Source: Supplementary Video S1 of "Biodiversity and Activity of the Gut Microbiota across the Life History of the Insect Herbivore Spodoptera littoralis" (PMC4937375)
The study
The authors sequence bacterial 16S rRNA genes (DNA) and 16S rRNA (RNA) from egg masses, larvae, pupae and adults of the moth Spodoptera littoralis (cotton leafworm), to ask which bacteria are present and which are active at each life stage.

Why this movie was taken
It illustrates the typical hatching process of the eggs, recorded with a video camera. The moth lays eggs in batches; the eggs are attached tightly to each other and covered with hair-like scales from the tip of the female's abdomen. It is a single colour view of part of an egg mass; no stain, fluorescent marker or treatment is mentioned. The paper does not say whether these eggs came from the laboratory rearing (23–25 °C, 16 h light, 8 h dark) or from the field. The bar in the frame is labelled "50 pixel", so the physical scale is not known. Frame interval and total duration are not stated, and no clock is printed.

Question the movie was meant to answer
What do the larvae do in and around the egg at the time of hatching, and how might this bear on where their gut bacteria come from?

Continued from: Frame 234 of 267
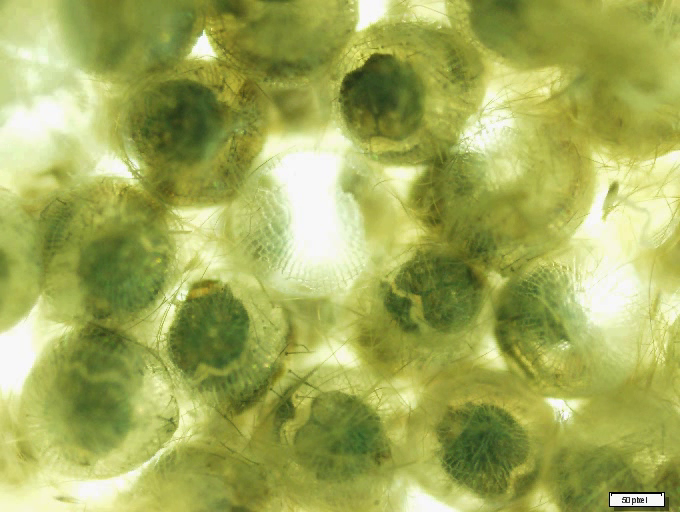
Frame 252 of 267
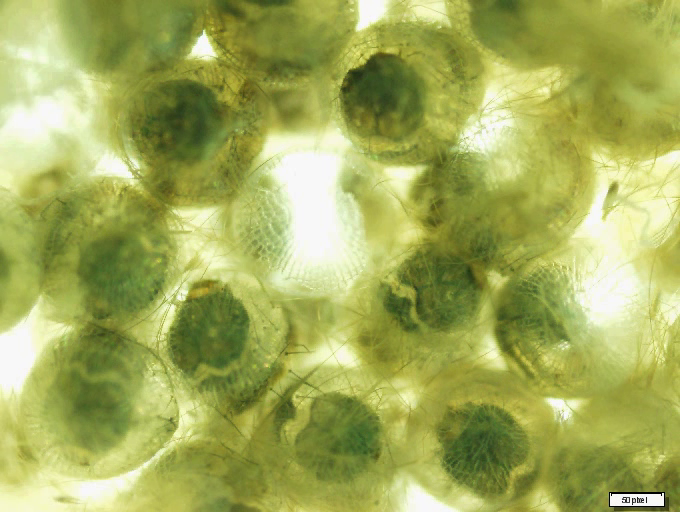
The clearest stroke now comes from the larva below the empty shell. Its head extends near frames 244 to 246, with the presumed mouth end turning dark, then draws back. By the end the lower limb of its neck band is thin and a brown rim, presumed to be mouthparts, shows at the far pole. The dark mouth end therefore goes with the head pushed forward and the brown rim with the head drawn back, as in its earlier strokes.

The larva above the empty shell is mostly resting: its flat-topped mouth end settles into a lower, rounder edge, while the suture and broad pale neck area stay visible, and no gap opens beside it. The quicker nodder makes several short strokes with its head mostly extended, its reddish-brown tip changing shape at the far pole and shrinking as the capsule draws back at the end.

Away from these larvae, a blurred brown shape between out-of-focus eggs darkens near frame 248. It has been in that place since the start and had paled near frame 202, so it probably belongs to another larva shifting inside its egg rather than a hatched one arriving. No emergence or chorion swallowing is visible.

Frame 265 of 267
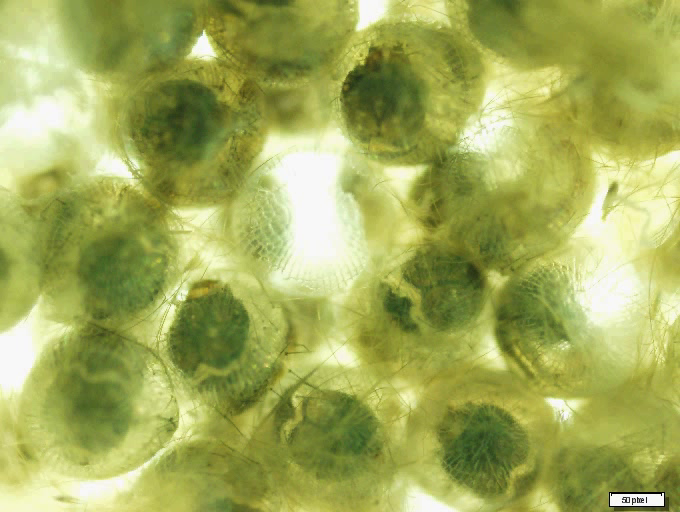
The larva below the empty shell makes one of its largest head strokes. It first draws back a little further, then near frames 261 to 264 the large capsule moves away from the small dark plate behind it, the neck opens into a wide, kinked band and the far pole turns dark. Separation of two hard plates across pale membrane fits a neck hinge better than rolling, probably driven by muscle and blood pressure that push the jaws toward the chorion.

The larva above the empty shell ends its rest. Its rounded mouth end roughens, then opens into two tall reddish-brown lobes with dark tips and a pale gap between them, as a pair of mandibles would look when parted, while the pale neck area narrows behind the capsule. Its jaws have again opened with the head drawn back, at the same site and with no widening gap in the shell. The quicker nodder draws its head back, and its neck gap closes nearly to the width it had early on.

The larvae followed here remain enclosed. Repeated movement of probable mouthparts close to the inner shell is well supported, so oral contact with chorion is plausible. Swallowing, feeding on scales or the empty shell, and bacterial transfer are not shown.

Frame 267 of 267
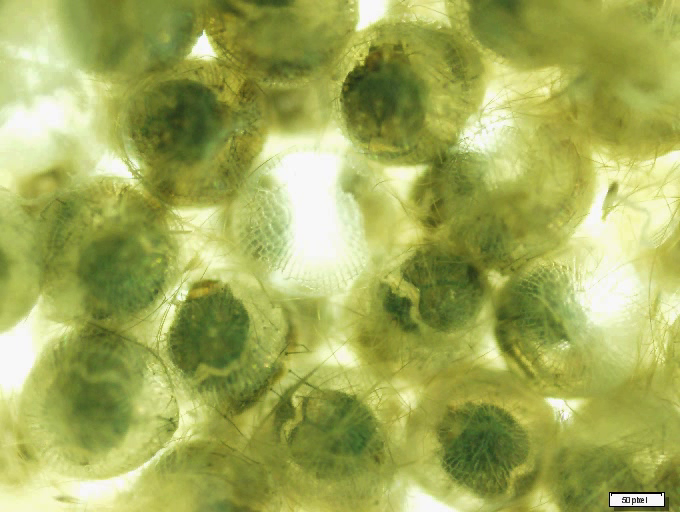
The larva below the empty shell begins to draw its head back in these last frames: the capsule slips partway toward the small dark plate, although the pale neck band is still wide and the far pole still dark. The larva above the shell keeps its mouth end tall, with two dark-tipped lobes parted and no gap in the chorion beside them. The movie therefore ends in the middle of strokes, with every larva followed still inside its shell.

Mouthpart and head movement close to the chorion is well supported, but actual contact and biting are inferred, because no mark or hole forms. The movie shows hatching effort before emergence, in bouts that differ between neighbours. Chewing out would probably bring chorion, and any microbes on it, to the mouth. The shell need not be the only source: in this species a labelled gut bacterium fed to larvae was later found in the next generation's oocytes but not in the chorion [PMC4906056]. Ingestion and bacterial transfer need other evidence, such as sequencing shells and newly hatched larvae.

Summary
These Spodoptera littoralis embryos have become fully formed larvae, each packed inside a chorion with a dark, hard head capsule joined to the plate behind by what is probably soft neck membrane. No clock is printed, so times are frame numbers. One central shell is already empty at frame 1, and its ragged edge never changes. The larva above it rocks its head from the start, holds its head forward from about 23 to 55, rolls it from about 107 to 121 and turns it back by 234. Between about 135 and 213 its mouth end opens and closes every 9 to 12 frames. Two larvae away from the empty shell are also active within the first 20 frames. One nods about every 11 frames and stops near 160. The other rests from about 20 to 95, then nods every 5 to 9 frames. By frame 44 two neighbours of the empty shell move: one slides around its shell, the other makes sharp head strokes from about 76. A blurred egg between the nodders also holds a moving larva. Others, including the brown-tipped larva, stay still throughout. No followed larva opens its shell or emerges.

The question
The movie answers this partly. It shows larvae moving heads and probably mouthparts close to the inner shell before emergence, most clearly in the larva above the empty shell (frames 98–214, 264–267) and in the one below it (near 78, 142, 155, 171, 191, 207, 264). Biting is inferred, because no notch or hole forms. Other caterpillars chew out and often eat shell, so microbes on the chorion or maternal scales could plausibly enter the gut this way. In this species, however, a labelled gut bacterium was also found in oocytes of the next generation and not in the chorion [PMC4906056], so a route inside the egg is possible too. Swallowing, feeding on scales or the empty shell, and bacterial transfer are not shown.

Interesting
First, larvae in one clutch work at different times and rhythms: one stops near 160 while another reaches further. In another moth, hatching of a single egg stick is spread over many hours [PMC5198207]. Hatching may depend on each embryo's age more than on jostling. I am fairly sure of the differences, but not of the cause. Timed recordings of intact clutches and separated eggs, with vibrations applied, would test it.

Second, two larvae share a stroke pattern. In the one above the shell the mouth end tends to open with the head drawn back and become compact as the neck area widens (most clearly 120–213). In the one below, a brown rim shows with the head back and a dark edge with the head forward (142, 171, 207, 264). This would suit a bite that closes as the head pushes. I am moderately confident of the coupling, less so that it is jaw closure rather than a nod, and the force source is a guess. High-speed side views, with blood pressure lowered by a small puncture, could separate pressure from muscle.

Third, the larva above the empty shell works beside one patch through many strokes and two head angles without a visible hole. It may be weakening the shell before cutting, or simply be confined by it. Confidence is low; electron microscopy of the inner chorion before and after strokes would show any wear.

